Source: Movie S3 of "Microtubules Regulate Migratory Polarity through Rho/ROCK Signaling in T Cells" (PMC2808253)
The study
The authors use drugs that act on microtubules and on Rho/ROCK signalling to study how microtubules contribute to the shape and migration of T cells. Migrating T cells normally have a lamellipodium at the front and a uropod at the rear.

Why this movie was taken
It is one of a set comparing untreated, taxol-treated (microtubules stabilised) and nocodazole-treated (microtubules depolymerised) cells. This is the nocodazole condition, as labelled in the frames. CCRF-CEM cells, a human acute T lymphoblastic leukaemia line, were treated with 20 µM nocodazole for 10 min, plated on a dish coated with the integrin ligand ICAM-1, and stimulated with 1 nM of the chemokine CXCL12. Single panel, greyscale transmitted-light view with no fluorescent marker (the exact contrast method is not stated). One frame every 15 s; the printed clock runs from 0 to 24 min. Cells were kept at 37°C. No scale bar is visible in the frames.

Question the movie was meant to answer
How do T cells treated with nocodazole behave on ICAM-1 with CXCL12, in shape, protrusions, speed and direction of movement?

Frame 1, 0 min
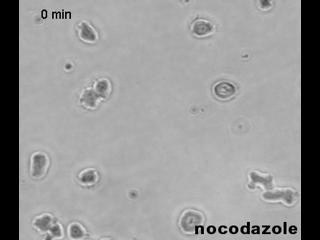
These are CCRF-CEM T lymphoblasts settling on ICAM-1, which their integrin LFA-1 binds, while CXCL12 signals through the receptor CXCR4 to activate integrins and polarise the cell. A migrating T cell normally pushes out a thin, actin-driven lamellipodium at the front, while Rho, ROCK and myosin II contract the rear and uropod, where the centrosome and most microtubules lie. Nocodazole removes those microtubules. In other cells, this frees the Rho activator GEF-H1 and raises contractility, so the movie asks whether T cells without microtubules can still hold a flat front, keep one axis and travel.

At the start, most cells are compact and round to oval, with no obvious broad lamellipodium or distinct uropod. Several have small knobs along their margins, most clearly in the touching pair and the small cluster, which could be blebs, where pressure from a contracting cortex bulges the membrane, or short ruffles; one frame cannot separate these. Two touching cells are already elongated, one with lobes at both ends, so shape change is possible in the drug, though which end leads is unclear. The smooth, oval cells may simply be less firmly attached so soon after plating. The rounding fits high contractility but does not prove it, and speed and direction need later frames.

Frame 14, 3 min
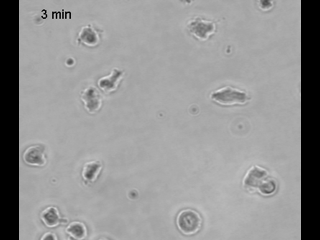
The cells are actively deforming without settling on one front-rear axis. The isolated oval cell becomes pointed, rounds up, puts out processes on opposite sides, keeps one while its body rounds again, and finally stretches into a spindle. The upper cell of the knobby touching pair likewise elongates, rounds within about a minute, then extends along a new axis. Protrusion and contraction therefore continue in the drug, but each extension is soon withdrawn, and most cells shift by less than about one cell length.

One likely explanation is high Rho/ROCK-driven myosin II contraction, with GEF-H1 release as a candidate cause, pulling in protrusions before one can dominate. The small, changing marginal knobs look like blebs, though short ruffles remain possible.

The two elongated cells draw together and then do opposite things. One spreads into a thin, ragged sheet, so flattening is not abolished. The other blurs out of the focal plane, reappears as a compact round body overlying its neighbour, and by 3 min sits beside it as a ball. It has probably let go of ICAM-1 for a time as it contracted. Rounding can thus be a passing contracted phase in cells that had already extended, and in this one it comes with loss of attachment. The large round cell barely changes and may still be loosely attached.

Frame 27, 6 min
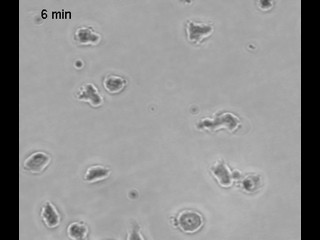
The cells keep breaking and rebuilding their axis, so without microtubules they are motile in shape but poor at holding a front. The isolated spindle branches, turns roughly perpendicular, rounds with marginal knobs, flattens into a triangle, then pulls into two lobes joined by a narrow waist. It shifts by less than its own length. Several others extend, round and extend again within minutes. Probably, contraction and protrusion compete at changing sites, consistent with excess Rho/ROCK activity, though signalling is not visible here.

Translocation is not abolished. Of the two cells that had overlapped, the angular one moves more than a rounded-cell diameter away from its ball-shaped partner, advancing steadily for most of the interval. A rounded knob remains between them, perhaps a uropod-like tail or a bleb held by adhesion. The partner follows partway and loses its smooth outline as knobs break out around it.

The large round cell now carries a patch of small knobs on one side for over two minutes without travelling. These are probably blebs forming repeatedly in one area of the cortex, although the first appears as a dark body just off the margin, so a captured floating particle is possible. Local bulging alone does not move the cell.

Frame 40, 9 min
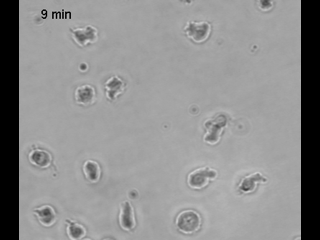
Individual cells keep cycling between contracted and extended states, out of step with one another. In the knobby pair, the branched cell rounds up while its round neighbour becomes angular and spiky, so the switch is probably driven within each cell rather than by a shared change in drug or chemokine. The isolated two-lobed cell draws its knob back into a rounded body within about a minute, spreads briefly into a thin, ragged sheet, then narrows into lobes along a new axis, with little net travel.

Polarity is not wholly lost. The cell leaving its partner moves about another body length, smooth end leading, and the knob stays with it at the rear, favouring a uropod-like tail over a transient bleb. The cell entering from the lower edge also travels, but repeatedly reorients. Without microtubules, contraction and adhesion can move a cell, but the axis is rarely held.

The large round cell's knobs shrink and disappear over about two minutes, which suits blebs being retracted by the cortex. The cell near the left edge rounds up and, without moving, puts out a thin, wavy strand from one side, so a contracted cell can still extend its surface locally.

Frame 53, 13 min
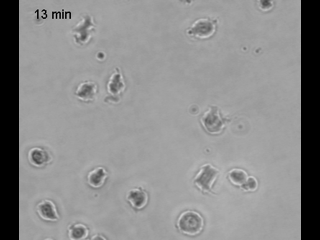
Front and rear now prove interchangeable in the cell that had left its partner. Its body and trailing knob become two lobes joined by a tight waist, then the knob enlarges as the old body shrinks to a small tail, all within about two minutes, and its advance stalls. Cytoplasm has apparently been squeezed through the waist, probably by myosin II contraction of the cortex on one side and weaker resistance on the other. The knob was therefore not a committed uropod. The waist resembles cytokinesis, but the lobes recombine, and the cell flattens into an angular sheet by 13 min, so spreading remains available.

Its former partner branches into several lobes, then gathers most of its volume into one. The cell near the left edge draws in its wavy strand, makes a large lobe beside it and pulls that back too, with almost no travel. The cell that came in from the lower edge moves roughly a body length while reshaping, so losing microtubules appears to destabilise the axis more than it blocks movement.

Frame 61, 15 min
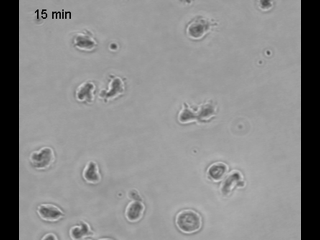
Without a microtubule array, the cells still switch rapidly between flat, drawn-out and compact states. The four-cornered sheet has reversed and now travels back the way it came: it narrows to a point that reaches its two-lobed neighbour, then becomes a smooth round cell within about a minute. Contact could have triggered the collapse, but isolated cells round up just as quickly, so contraction already under way may explain it. The neighbour draws much of its small lobe into a bent body.

The ragged cell above them extends a new process from its side, fills it and becomes two lobes joined by a waist. The leading end advances about a cell diameter while the rear withdraws less, so this is partly stretching. The lower central cell moves most of its volume into a smooth front, leaving a narrow, uropod-like tail. The small dark body beside that tail is a fixed particle that was there before the cell arrived, so it is not part of the rear. Both cells fit contraction-driven cytoplasmic flow, though actin protrusion may contribute.

The upper cell rounds away from thin, beaded strands, probably retraction fibres still held by adhesions, suggesting that contraction works against attachment.

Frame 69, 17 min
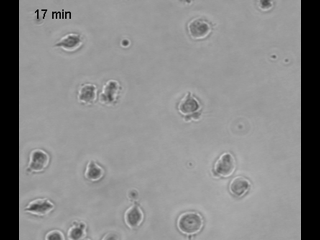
The cells keep failing to settle on one front, but an axis can now persist for a minute or more. The two-lobed cell sprouts arms in several directions, then gathers nearly all its volume into one round body with small blebs at its lower edge, so competing ends are resolved by contraction and it gains almost no ground. The small cell left of centre pinches into a dumbbell, rounds and becomes pointed again in place, which fits shifting cortical constrictions that pump cytoplasm back and forth.

By contrast, the upper left cell extends a narrow process and advances steadily about half its length behind it. Its leading end is a spike rather than a broad lamellipodium, so protrusion, probably actin-driven, still works but stays focused.

The lower central cell briefly refills its tail, then draws its body away, and the tail thins into a neck that still points to the fixed particle behind it. The rear is probably held there by adhesion to the dish or the particle, so slow rear release may limit travel alongside unstable polarity.

The large round cell, smooth at 15 min, again puts out a few small knobs, so its surface activity comes in episodes.

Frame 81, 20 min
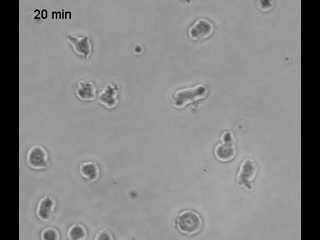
The cells keep converting one axis into another, and in one the site of narrowing changes place. In the cell above the right-hand pair, the former round, blebbing body stretches, branches into arms, then becomes a two-ended rod at a steep angle to its earlier axis, with only about half a cell diameter of net travel. The upper cell of the right-hand pair bends into a crescent with a broad, ragged outer edge, so wide spreading remains possible. Its inner notch deepens, and within about 30 s it becomes a round body and small lobe joined by a waist, probably through local myosin II contraction. Its neighbour flattens and branches, then draws most of its volume into a smooth front with a forked tail, moving about half a body length.

The lower central cell frees its tail from the spot that had held it and travels out of view, gaining about a cell diameter in little over two minutes with a pointed rear drawn in behind. Its rear can therefore release, and the attachment delayed it only briefly.

The upper left cell loses its leading spike, rounds, drifts back and sprouts new points, so that front lasted only minutes. The knobby pair stays active but in place. The large round cell briefly becomes angular with knobs on two sides, then smooths again without travelling.

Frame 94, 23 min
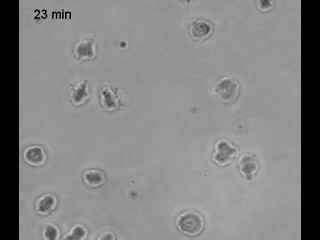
The cells can still turn one contraction cycle into real movement without microtubules, but they do not sustain it. The two-ended rod tightens a waist and, within about a minute, most of its volume passes into a broad, smooth front along its long axis, leaving a round knob on a narrow neck. The rear then draws in, so the cell gains more than one rounded-cell diameter in under two minutes. Probably, rear myosin II contraction drives the cytoplasm forward while the front adheres. The cell then becomes a ragged, angular sheet and rounds again, with little further progress.

The two-lobed cell drains its small lobe into a round body, then lobes again in place. Its neighbour touches it through a thin process, separates, and keeps a tail knob for nearly three minutes while moving well under a body length, so a lasting rear does not by itself guarantee travel.

The knobby pair separates slightly but stays local, and the large round cell hardly changes, which shows that responses still vary between cells.

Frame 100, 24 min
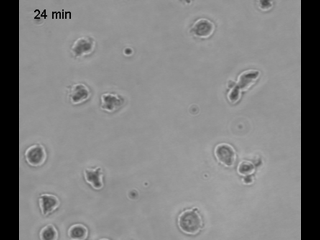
The cells end the movie still cycling between contracted and extended states, with no lasting front. The right-hand cell, round at 23 min, sprouts opposed points, stretches into a spindle within about 45 s, then forms a tight waist with a side knob beside it. Its upper end advances while its lower end barely withdraws, so this is mostly stretching. The waist probably marks local myosin II contraction, and the knob may be a bleb squeezed out beside it.

The two-lobed cell absorbs its lobe and becomes oval in place. Its neighbour keeps its tail knob but pushes a second process from another side as its body shrinks, so a lasting rear does not secure one opposing front. Lower-left cells turn from oval to angular or triangular, and the large round cell regains small marginal knobs, so its cortex remains active.

Across 24 min, these cells protrude, contract and sometimes travel, but rarely hold direction. Excess Rho/ROCK activity remains a plausible cause, which would need ROCK inhibition to test.

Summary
These T lymphoblasts kept protruding, contracting and adhering to ICAM-1 in nocodazole, but rarely held one front–rear axis. Most were compact at 0 min. By 3–6 min many were cycling between round, lobed, spindle and ragged flat shapes, out of step with one another. One cell balled up over its neighbour near 3 min, probably detaching for a time. Another travelled about two rounded-cell diameters in one direction from 3 to 9 min, then its trailing knob grew as its body shrank, so front and rear exchanged, and by 15 min it had turned back. Waisted, two-lobed cells recurred at 15, 20 and 24 min, probably because the cortex contracted locally and pushed cytoplasm between lobes. Translocation came in bursts: one cell gained over a rounded-cell diameter in under two minutes between about 20 and 22 min, while the large round cell and the upper cell stayed in place.

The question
Largely answered for shape and persistence. Nocodazole-treated cells are contractile and changeable: round, lobed or waisted, often with bleb-like knobs, and without a lasting broad lamellipodium or committed uropod (6, 15, 20 and 24 min). They protrude as points, lobes or brief ragged sheets. Of ten cells that could be followed throughout, eight end within one rounded-cell diameter of their start, although several wander much further on the way; the right-hand pair end about two diameters away. In the paper's untreated movie, six of ten tracked cells end two to four diameters away, often elongated with flatter fronts, while four stay near their start. The samples are small, but they suggest that what is lost is mainly persistence. Absolute speed cannot be given without a scale bar, and no gradient is described, so direction here means persistence rather than chemotaxis.

This movie does not test Rho/ROCK. In a companion movie, a nocodazole-treated cell given the ROCK inhibitor Y-27632 at about 12 min loses most of its knobs over several minutes and then shows thin frontal sheets and a steadier rear, which supports ROCK-driven contraction as the cause. In dendritic cells in channels, nocodazole likewise spares locomotion but makes cells switch direction, and ROCK inhibition reverses this (PMC7265309).

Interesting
First, lobes exchange volume through a waist (9–13, 20–24 min). In the paper's one-frame-per-second movie of a nocodazole-treated cell, a round lobe shrinks over about 80 s while a bleb cluster elsewhere on the cell grows into a new lobe, so repeated blebbing in one area, rather than a new lamellipodium, may build the new end here too. I am fairly sure of the exchange, less of its cause, and 15 s frames are too sparse to follow single blebs. Imaging myosin II and a Rho activity sensor, with GEF-H1 knockdown, would test it. A nuclear label would show whether the nucleus crosses the waist.

Second, the large round cell forms small knobs in episodes (about 4–8 min, 16–20 min and again by 24 min) and is smooth between them, without travelling. It may be weakly attached, or in mitosis, which would explain its size and roundness. Similarly round, stationary cells occur in the untreated movie, so the drug need not be the reason. I am confident of the contrast with its neighbours, but not of the explanation. Interference reflection microscopy and DNA or phospho-histone H3 staining would separate these.

Third, the upper cell rounds away from beaded strands at 15 min, and the lower central cell stays linked by a thin neck at 17 min before breaking free. These may be retraction fibres and a held tail, suggesting that LFA-1 adhesions outlast contraction; confidence is moderate. Membrane and LFA-1 labelling, with varied ICAM-1 density, would test this.

